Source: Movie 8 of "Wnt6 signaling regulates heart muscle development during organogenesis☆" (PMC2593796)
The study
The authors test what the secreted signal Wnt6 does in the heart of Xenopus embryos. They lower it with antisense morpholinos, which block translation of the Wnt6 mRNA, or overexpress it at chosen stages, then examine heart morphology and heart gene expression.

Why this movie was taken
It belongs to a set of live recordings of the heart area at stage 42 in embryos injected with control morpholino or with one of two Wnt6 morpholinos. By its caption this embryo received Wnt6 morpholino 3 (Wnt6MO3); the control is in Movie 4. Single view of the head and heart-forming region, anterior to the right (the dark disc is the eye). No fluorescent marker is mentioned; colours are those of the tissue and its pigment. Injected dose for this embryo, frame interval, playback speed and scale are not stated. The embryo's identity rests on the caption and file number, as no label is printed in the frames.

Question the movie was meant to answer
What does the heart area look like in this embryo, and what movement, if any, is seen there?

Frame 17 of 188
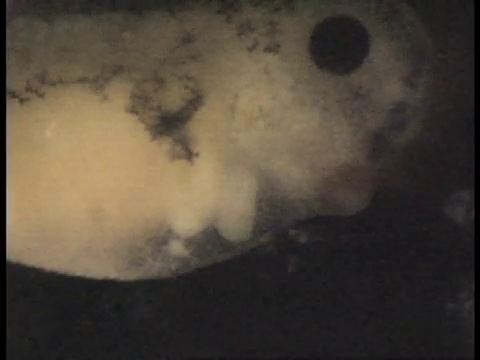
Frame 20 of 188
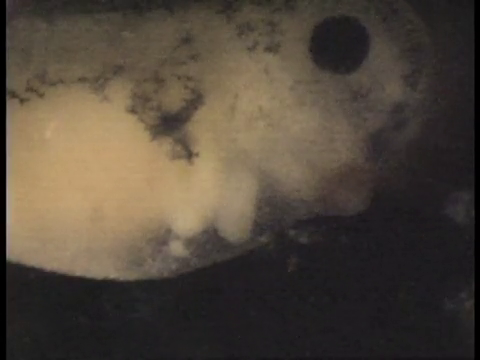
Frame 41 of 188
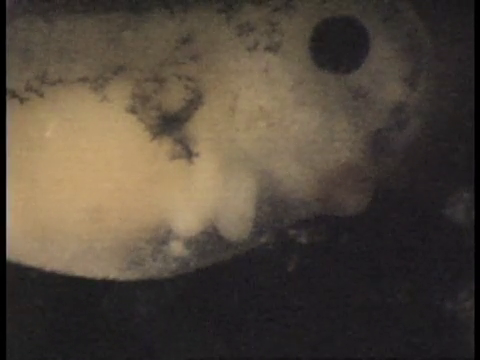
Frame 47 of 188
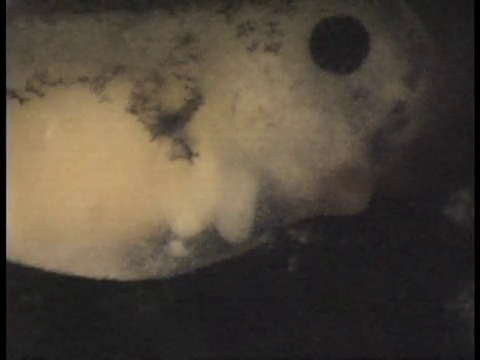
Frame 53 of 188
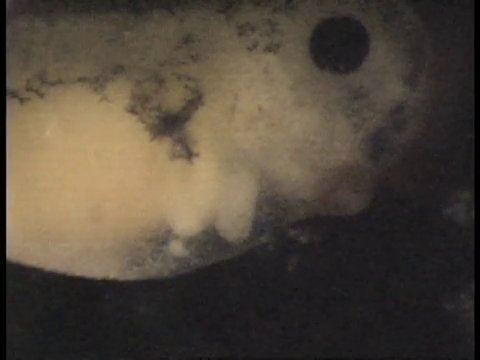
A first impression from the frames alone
A faint, regular heartbeat-like movement persists in a heart that looks still by eye. Seen: the lobe's tip is drawn up and its lower front edge is fuller near frames 17, 43, 70, 97, 123, 150 and 177. The outline is more tapered and the tip lower near frames 22, 49, 75, 102-107, 129-134, 155-161 and 182-188. The notes put the stroke at about 3% of lobe width and the spacing at 26-28 frames over seven cycles, while the rear lobe, ventral skin and jaw do not follow. Inference: this Wnt6MO3 embryo probably retains paced, excitable heart muscle, so the phenotype would be a severe loss of mechanical output and not a silent or absent heart. That difference is easily missed when movies are scored by eye as beating or not beating. The stroke is close to the video noise, so it needs an objective measurement.

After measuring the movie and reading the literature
A nearly still frog heart still twitches regularly
In one frog embryo with lowered Wnt6, whose heart was described as almost not beating, the presumed heart lobe still makes a tiny, clock-like rocking movement, at about half the rate of the one control embryo examined.

Lowering Wnt6 leaves Xenopus embryos with an enlarged heart that often beats poorly. This stage-42 embryo was described by its authors as showing "almost absence of any detectable heart beating". The movie cannot show whether its heart muscle is electrically active or whether it pumps, and nothing here tests that Wnt6 is the cause.

What is seen is a rhythm. The front lobe moves about 1.2 pixels, on a width of 34, every 27 frames. Seven strokes of seven arrive at intervals of 26 to 28 frames. The eye, skin and jaw do not follow, and the rhythm traces the lobe's edge four times more strongly than anything elsewhere in the frame. Vibration or video compression cannot explain that.

The motion is mostly a rocking. Front and rear edges go forward together as the tip rises, and the lobe's area changes by under one per cent. It is not rigid: timing shifts by about six frames along the front edge, and one level narrows by up to 1.7 pixels. A weak heartbeat is the likeliest cause (about 85%), since beating in another morphant outlines the same lobe. Whether this lobe contracts or is towed is less certain (about 65% contracts).

All four morphants examined, and the control, keep a regular rhythm, including both embryos captioned as almost lacking a beat. Strokes are several-fold smaller here than in the control, but magnification could not be corrected. The slow period occurs in only one of four; the other MO3 embryo keeps the control's rate. Slowing therefore cannot be assigned to Wnt6. Blocked alternate beats would give exactly such a halved rate. Two levels of the front edge do carry a component at twice the rate, equal to or stronger than the main one, but they flank the point where the motion reverses, where a harmonic would stand out. Block is not favoured, and not excluded.

The paper already says surviving beats are "slow or abnormal", and its Figures 2 and 5 show raised muscle markers in morphants; no figure or supplement opened plots beating. Elsewhere the kind is known: myh6-depleted hearts twitch faintly at high magnification, and Adprhl1-depleted hearts are inert yet carry calcium waves, less often than normal. What remains new is a measurement: a Wnt6 morphant heart called almost still keeps regular time. Calcium imaging of many Wnt6 morphants would test whether pacing is spared while force is lost.

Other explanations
1. Vibration, drift or codec cycle: <2%. No matching motion in eye, skin, jaw or background.
2. Passive lobe (liver/foregut or non-contracting ventricle) swung by a beating chamber out of view: about 25%. For: edges move together, small area change. Against: largest motion at the free tip, no stronger mover seen above, graded timing. A pendulum of soft tissue could do the same.
3. Gut, gill or breathing rhythm: about 5%. Jaw has no such component.
4. 2:1 conduction block (compatible with reading 1, a cause of the slow rate): about 15%. For: 26.95 is close to twice the control period; at front-edge row 198 the 13.5-frame component (0.30 px) exceeds the 27-frame one (0.18), and at row 186 they are equal. Against: these rows flank the place where the 27-frame motion reverses, so the fundamental would cancel there and leave the harmonic; elsewhere on the edge 13.5 is weaker and the plotted folds show one main stroke per cycle. Not excluded.
5. A cold or moribund embryo rather than a Wnt6 effect: about 20% for the slow rate. Temperature, anaesthetic and dose are not given; the other MO3 embryo (Movie 6) beats at control rate.

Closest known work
PMC2593796 (source, opened): same movie, verbal description of slow/abnormal/almost absent beating, no measurement.

PMC2786259 (opened), nearest for the observation: myh6 knockdown in Xenopus tropicalis; about half had no detectable heartbeat, the remainder faint twitching insufficient for circulation, and its Movie S2 shows weak twitching at high magnification in a heart with almost no visible beat. Same residual twitch and same scoring lesson. Differs: sarcomere gene.

PMC4990356 (opened), nearest for the interpretation: Adprhl1 knockdown in Xenopus laevis; inert ventricles still carry calcium waves at stage 42, 0 of 22 with conduction block, transient frequency reduced; one tadpole's atrial contraction is weakly propagated through the ventricle. It shows directly what is only inferred here. Differs: another gene, small ventricles.

PMC5769647 and PMC9363125 (opened): matched passages give no beating data. PMC11128277 and PMC6763566: search hits only.

Left as new: only the measured period, regularity and stroke for Wnt6 morphants.

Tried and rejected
- Codec or duplication cycle: every 6 frames, not 27, not local.
- Whole-embryo vibration: rejected.
- 2:1 block: not favoured, not excluded; two front-edge rows have 13.5 at least equal to 27.
- Pure squeezing: no regular width minima at y=225, area 0.7%. Pure rigid rocking also rejected: timing and width vary by row.
- Normalising stroke by eye diameter: failed; the "tenth of control" ratio is withdrawn.
- Sensitivity: the same spectra find the plain beats in Movies 4-7. In Movie 11 the first search missed the heart; a finer scan gave a weak spot at (260,177), 18.5 frames, 6.4x median against at most 4.8x at periods outside 17.5-19; selected by scanning.
- Not runnable: calcium/voltage, blood flow, sibling numbers, Movies 9 and 10 (limit of five movies used).

